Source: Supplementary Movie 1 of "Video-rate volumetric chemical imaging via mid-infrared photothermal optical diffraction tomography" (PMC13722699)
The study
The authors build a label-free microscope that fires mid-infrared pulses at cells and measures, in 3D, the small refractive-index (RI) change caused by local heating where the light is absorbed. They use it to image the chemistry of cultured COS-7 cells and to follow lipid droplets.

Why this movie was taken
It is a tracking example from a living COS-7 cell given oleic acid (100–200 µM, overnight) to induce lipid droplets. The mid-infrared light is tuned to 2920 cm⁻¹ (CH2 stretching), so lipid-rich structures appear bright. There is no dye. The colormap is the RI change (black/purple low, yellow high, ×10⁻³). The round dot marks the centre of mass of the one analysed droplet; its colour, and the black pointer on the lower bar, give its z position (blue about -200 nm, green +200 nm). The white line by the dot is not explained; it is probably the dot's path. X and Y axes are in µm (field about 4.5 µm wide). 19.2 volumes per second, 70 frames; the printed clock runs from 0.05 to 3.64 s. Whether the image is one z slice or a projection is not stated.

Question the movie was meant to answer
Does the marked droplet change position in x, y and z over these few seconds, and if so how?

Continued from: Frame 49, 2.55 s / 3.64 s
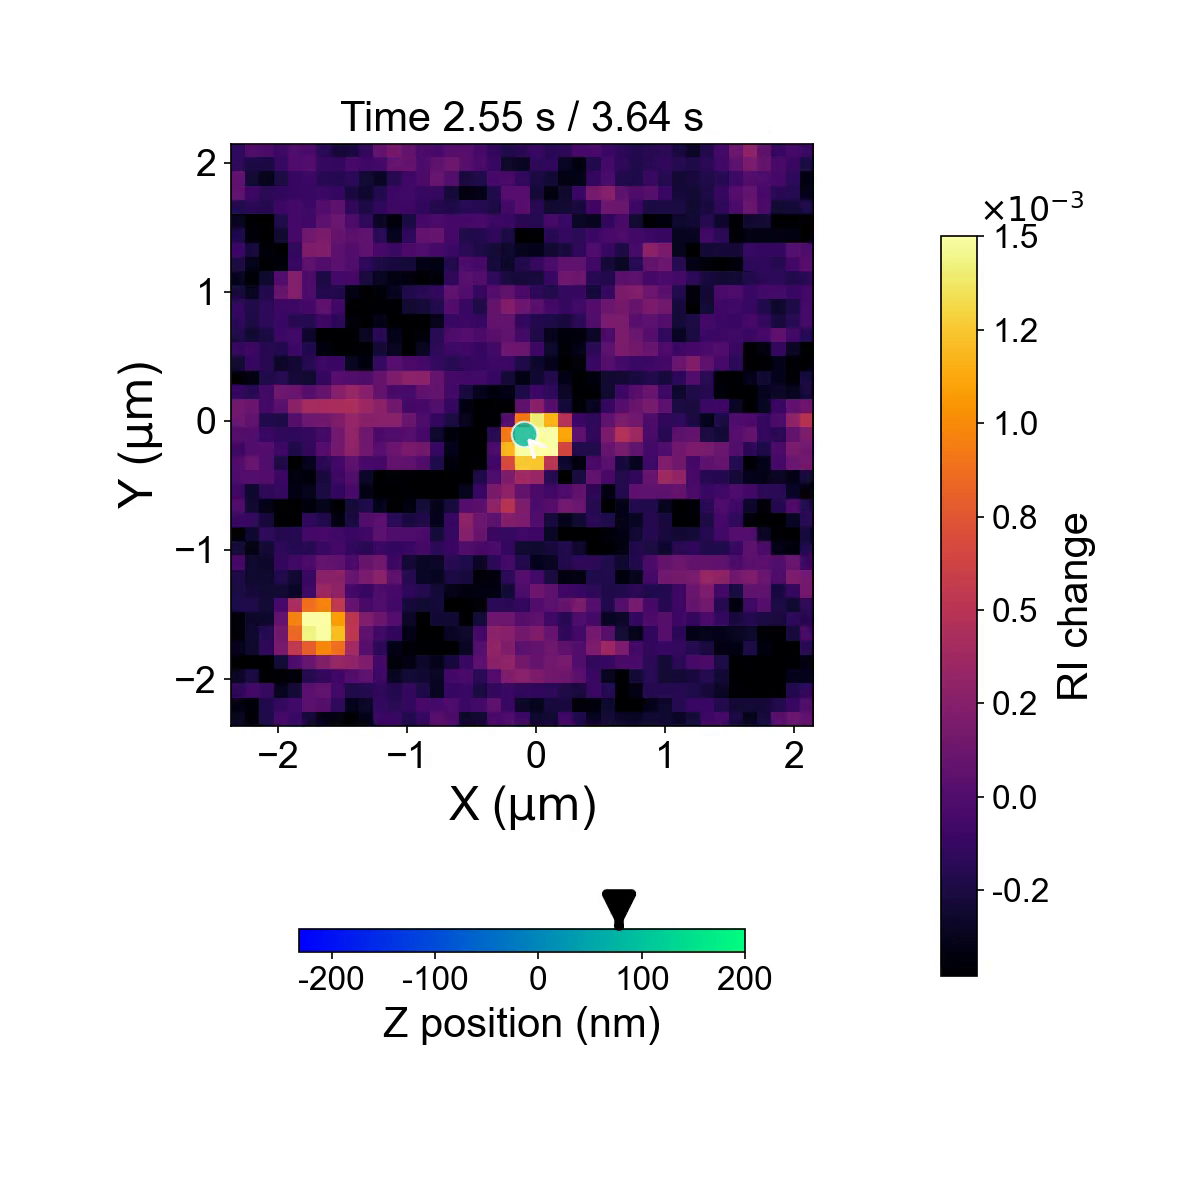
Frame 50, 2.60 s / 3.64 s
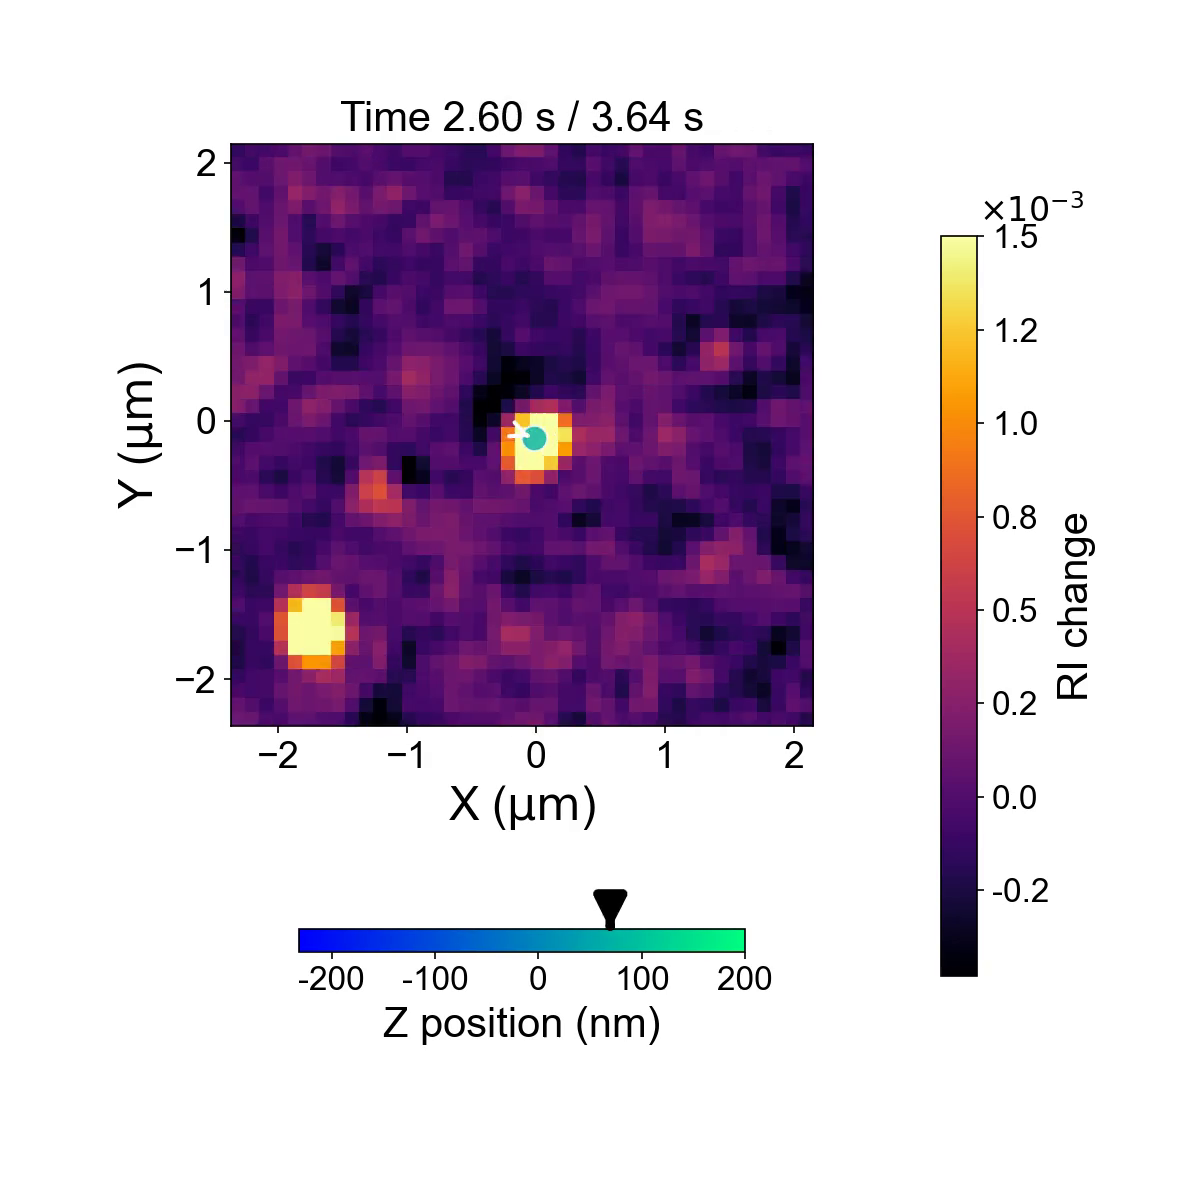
The droplet is essentially staying put in its pocket of cytoplasm. Its centre moves back about 0.09 µm, undoing most of the last step, and again sits in the middle of a CH2-rich footprint that has not shifted sideways. This supports the view that the last step was mostly localisation error rather than a motor pull. Depth barely changes, from about +80 to +70 nm, so this volume shows none of the rapid bobbing seen just before. One quiet step cannot tell a tether from viscous confinement.

The second droplet looks larger and brighter without changing position, and the marked droplet's footprint also broadens slightly. Triacylglycerol synthesis could not plausibly enlarge a droplet this much in 0.05 s. The background brightens too, so a signal change probably contributes, perhaps with the second droplet moving closer to focus.

A compact weak spot lies between the droplets, about 1.3 µm from the marked one. It could be a small droplet or lipid-rich membrane in focus, but a single volume does not exclude noise.

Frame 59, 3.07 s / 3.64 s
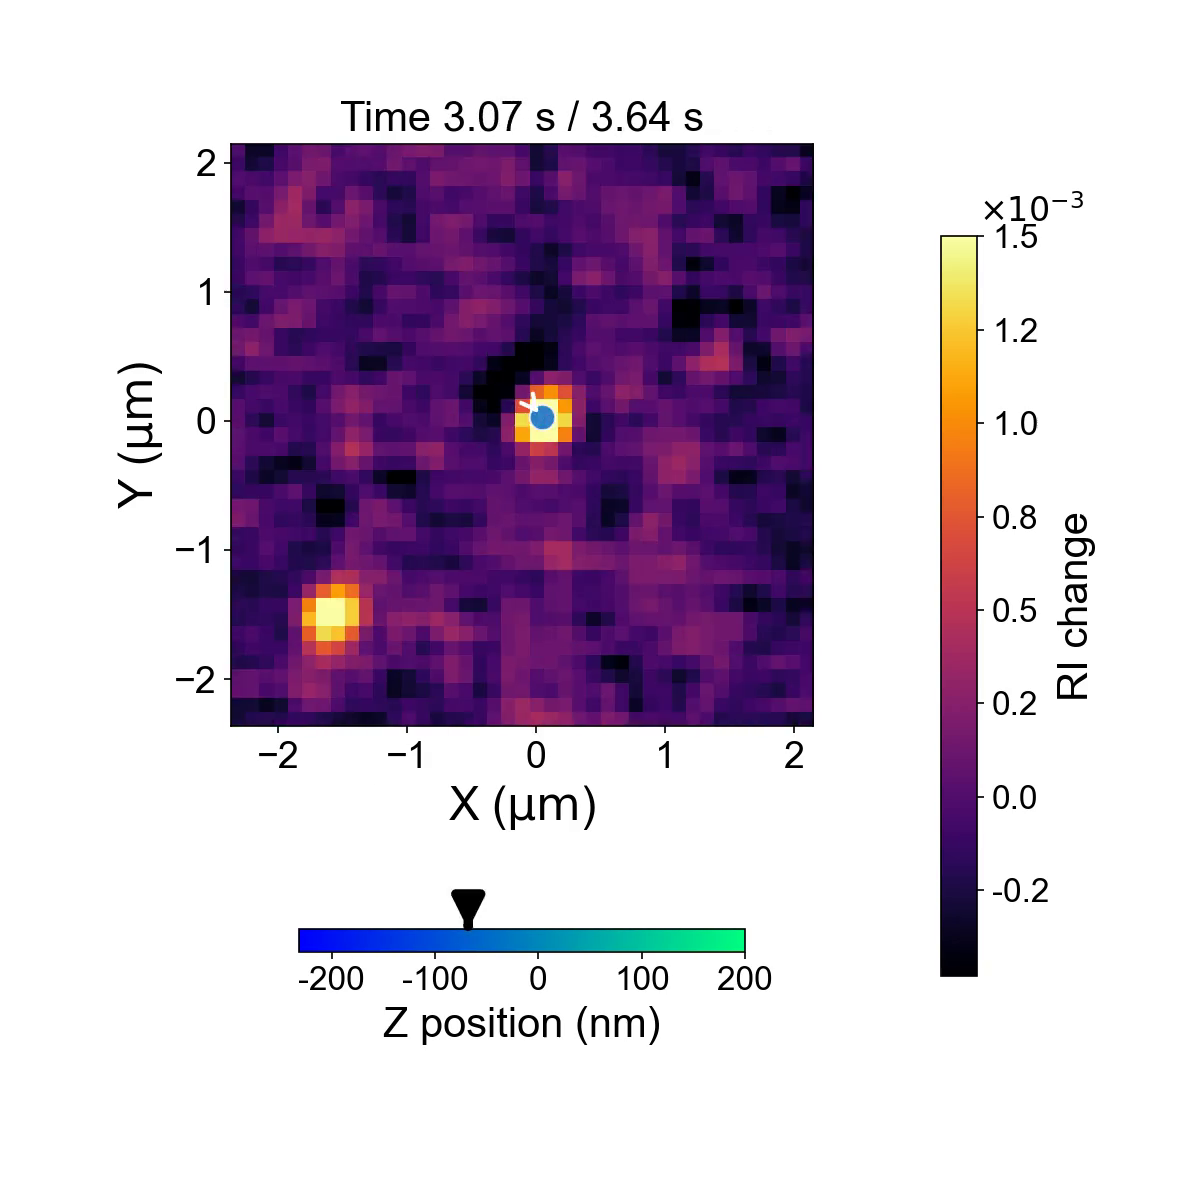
The droplet is again wandering back and forth in a local pocket of cytoplasm. Its centre pauses, moves out, sweeps about 0.2 µm sideways by 2.86 s, returns as far in one volume, makes another excursion of almost 0.2 µm at 3.02 s, and ends about 0.18 µm from where the interval began but only 0.06 µm from the origin. Its CH2-rich footprint follows these sweeps. The second droplet goes slightly another way during the 2.86 s return and makes its own largest move, about 0.14 µm, in the last volume. The two therefore jostle largely independently, as thermal and active cytoplasmic forces would produce.

In z the centre plunges to about -195 nm at 2.70 s, recovers over the next two volumes, wavers near the reference and ends near -70 nm. The plunge, about 180 nm in one noisy volume, may be partly axial error.

A weak CH2 spot on the marked droplet's far side from its neighbour is present in most volumes, though lost at 2.70 s, so it is probably a small droplet or lipid-rich membrane; the spot between the droplets does not last, favouring noise. Both large droplets end with smaller footprints, more plausibly from signal or focus changes than from lipolysis within half a second.

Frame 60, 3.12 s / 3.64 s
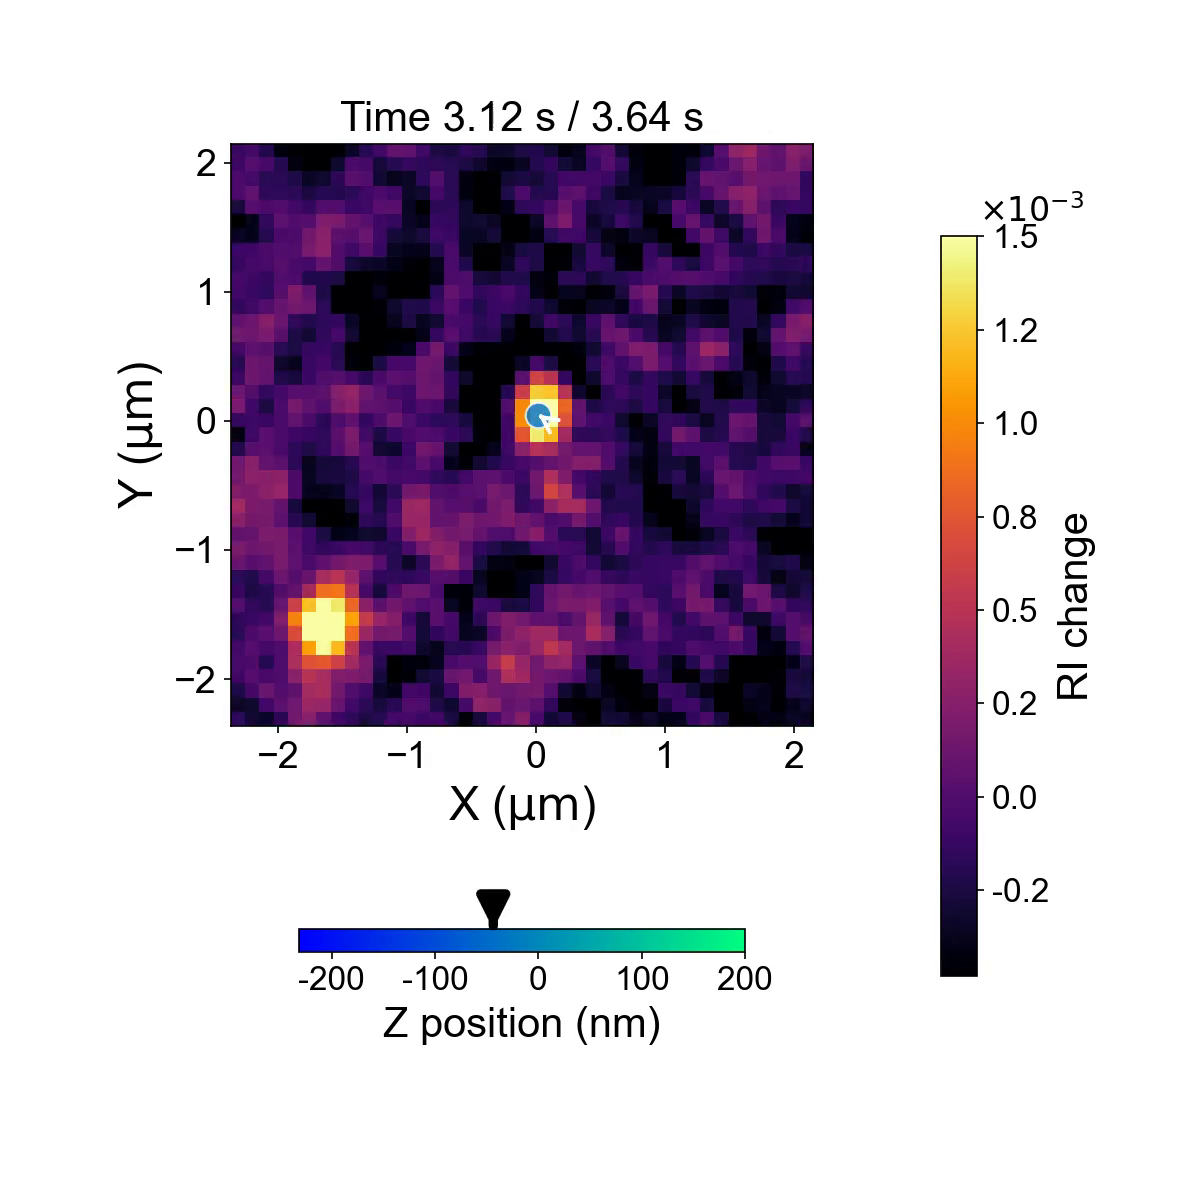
The marked droplet pauses in its pocket of cytoplasm. Its centre moves only about 0.03 µm sideways, ending roughly 0.05 µm from the origin, and rises from about -70 to -45 nm. Both changes are small enough to be localisation error, and its CH2-rich footprint stays put apart from a slight extension along one side. A droplet on a loose tether or in a viscoelastic mesh would pause like this, but one quiet step cannot distinguish these or exclude chance.

The second droplet shifts about 0.1 µm away from it, roughly one pixel, so the movement is unlikely to be shared drift and probably reflects local jostling. It also regains a larger, brighter footprint in 0.05 s while the background darkens. A focus change is therefore likelier than an overall signal rise, and this supports the view that its recent shrinkage was not lipolysis.

The weak far-side CH2 spot remains, though fainter. A new patch beside the marked droplet could be noise.

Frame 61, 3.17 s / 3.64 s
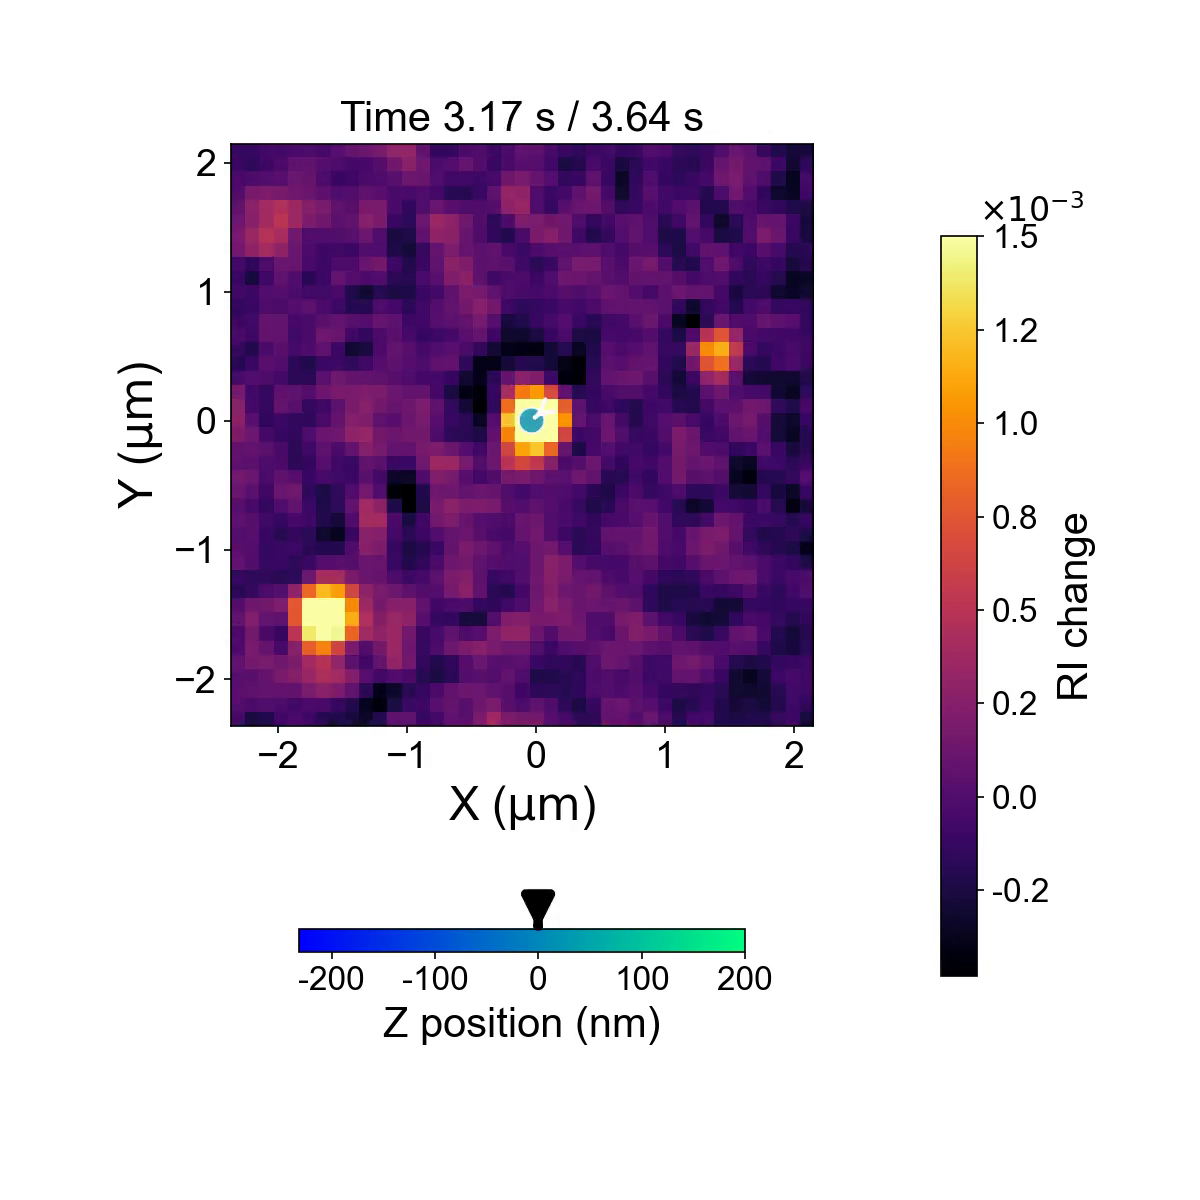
The marked droplet takes another small step within its pocket of cytoplasm. Its centre shifts about 0.07 µm sideways, ending about 0.03 µm from the origin, and rises from about -45 nm to the z reference. The CH2-rich footprint moves roughly the same way, by about a pixel, while the second droplet shifts slightly the other way if at all, so shared drift alone cannot explain the step. Thermal jostling on a loose tether or in a viscoelastic mesh is enough; no motor run is evident.

The far-side spot, about 1.5 µm away, stays in place but roughly doubles its signal into a compact peak. This strengthens the case for a real small droplet, probably moving closer to focus, since lipid synthesis could not act this fast. The marked droplet's footprint also broadens as the surrounding dark areas lift, so a signal or focus change is likelier than growth. The patch beside it has vanished, favouring noise.

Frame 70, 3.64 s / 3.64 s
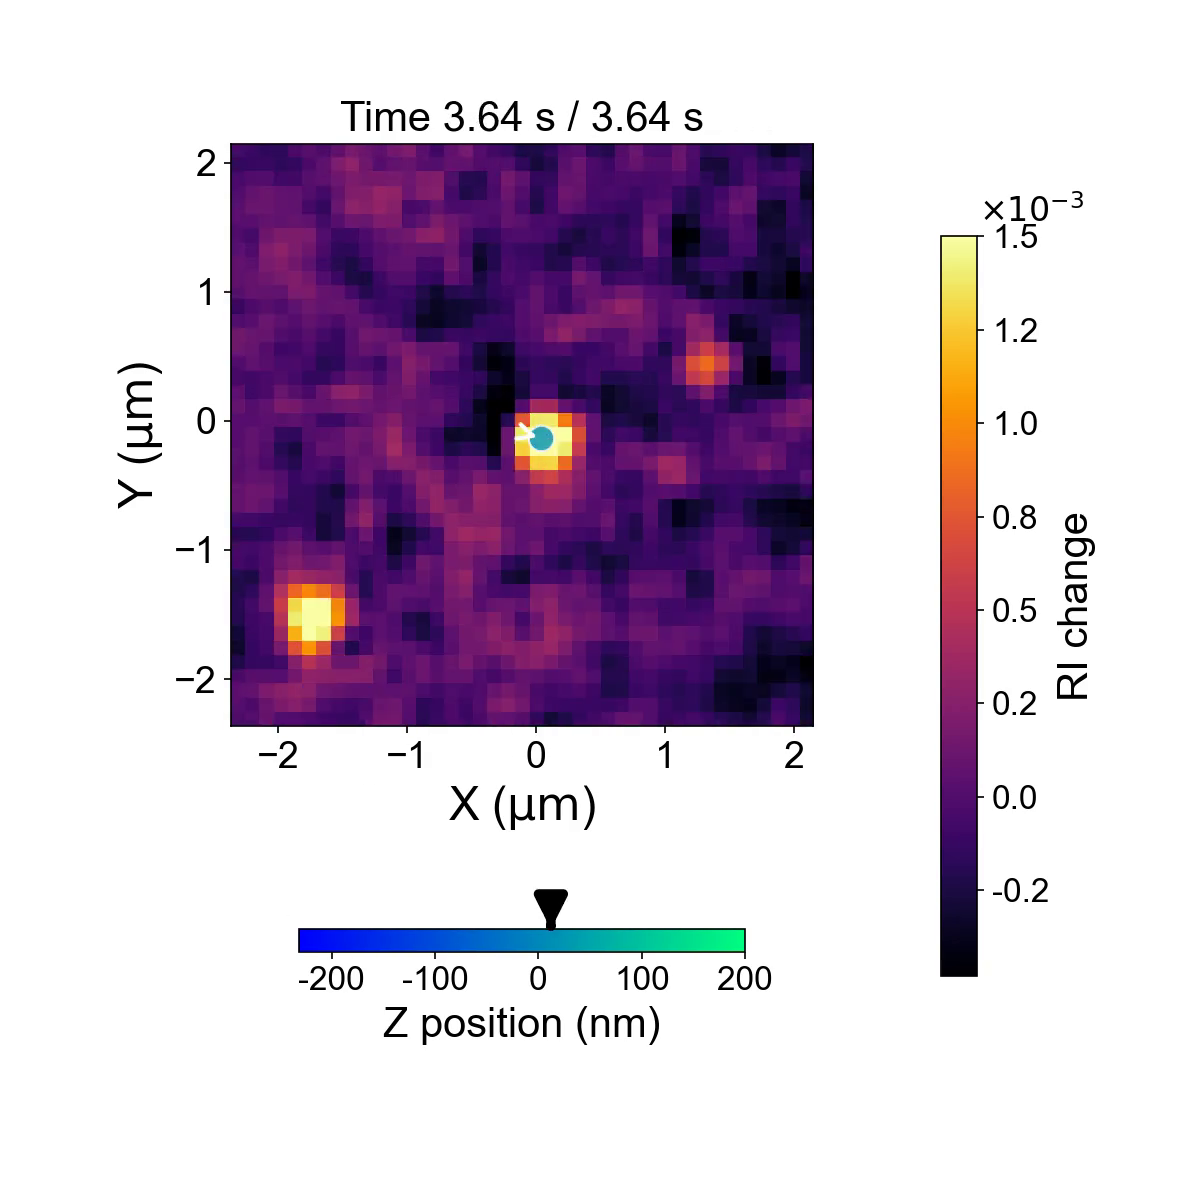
The marked droplet ends the recording still confined to its patch of cytoplasm. Its centre steps back and forth sideways by up to about 0.2 µm, finishing about 0.14 µm from the origin. After 3.6 s without sustained transport, a loose tether or viscoelastic confinement remains the likeliest explanation, but slow diffusion or brief motor pulls cannot be excluded. The droplet's CH2-rich footprint shifts about 0.17 µm with the net movement, while the second droplet moves about 0.1 µm in another direction and the far-side spot only jitters about its usual place, so shared drift alone cannot explain it.

In z the centre drops about 280 nm in one volume to about -230 nm at 3.28 s, its lowest point and the limit of the scale, is still near -145 nm in the next, then recovers to about +105 nm and ends near +15 nm. The lowest point is doubtful because the centre then sits well off the footprint's middle.

The far-side spot is present in every volume of this interval, supporting a real small structure such as a droplet. Its repeated flicker means that attributing its brightening mainly to focus was too confident; signal variation probably contributes. Neither large droplet visibly fuses or loses lipid.

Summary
The COS-7 cell stores the oleic acid it was fed as neutral lipid. From other work, ER enzymes make triacylglycerol, which buds into droplets that are held by organelle contacts, jostled thermally or carried by motors. Here the droplets' CH2-rich chains absorb the mid-infrared pulse, so the marked droplet and a neighbour about 2.3 µm away stand out throughout.

Two kinds of motion overlap. The marked centre jitters by about 0.1 µm per volume, mostly reversing at once. Beneath this, averaged over five volumes, the droplet wanders slowly along one direction: about 0.3 µm out between 0.16 and 1.4 s, back by 2.4 s, partly out again by 3.1 s, then back. Its widest excursion, about 0.3 µm from the axis origin, came at 1.61 s; most of it reversed in the next volume. The neighbour stays within a few hundredths of a micrometre. This probably reflects thermal and active pushes on a droplet held by viscoelastic cytoplasm or a loose tether, but neither is visible. Neither droplet visibly fused or lost lipid.

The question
Partly answered. Yes, the droplet changes position sideways, wandering without sustained travel. Between 0.05 and 3.64 s its centre shifts only about 0.08 µm sideways, although it ranges over almost 0.5 µm. The slow wander is real: the CH2-rich footprint follows it and the neighbour does not. Its spread grows as if it diffused at roughly 0.01 µm²/s, about a hundredfold slower than such a sphere in water, and levels off beyond about 1 s, as confinement would; one short track cannot prove that. In well-fed cultured cells elsewhere, droplets stayed within 1 µm² for 300 s [PMC10582609].

The z trace runs from about -230 nm (3.28 s) to +190 nm (1.04 s), but has no trend and no memory from one volume to the next. It could be axial error or rattling faster than the volume rate. No slow z wander is detected. Brief motor pulls cannot be excluded.

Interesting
1. The two large droplets differ in mobility: the marked footprint scatters by 0.07-0.11 µm along each axis, its neighbour by only about 0.04 µm, which also bounds shared drift plus lateral error. The neighbour may be more firmly tethered, or larger or in stiffer cytoplasm. Fairly sure of the difference, unsure of the cause. In Drosophila cells, small nascent droplets without the ER protein seipin moved faster than normal droplets [PMC5035145]. Track both in 3D for longer, in fixed cells, and after microtubule or actin disruption or seipin loss.

2. A weak CH2 spot on the far side, about 1.4 µm away, shows in most volumes and stays within about 0.1 µm of one place while the marked droplet wanders. The early dismissal of most patches as noise was too broad for this one. It may be a small droplet or lipid-rich membrane; sure it recurs, unsure which. Many other patches belong to a background pattern that repeats between distant volumes, such as 0.94 and 3.12 s, so they are probably artefact. Test with a droplet dye, an ER marker and the ester carbonyl band near 1745 cm⁻¹.

3. A low-signal zone borders the marked droplet on one side in about nine tenths of volumes, and rarely so clearly beside its neighbour. It could be a lipid-poor compartment, but a reconstruction artefact is at least as likely. Low confidence; image lipid beads, and retune to water or protein bands.

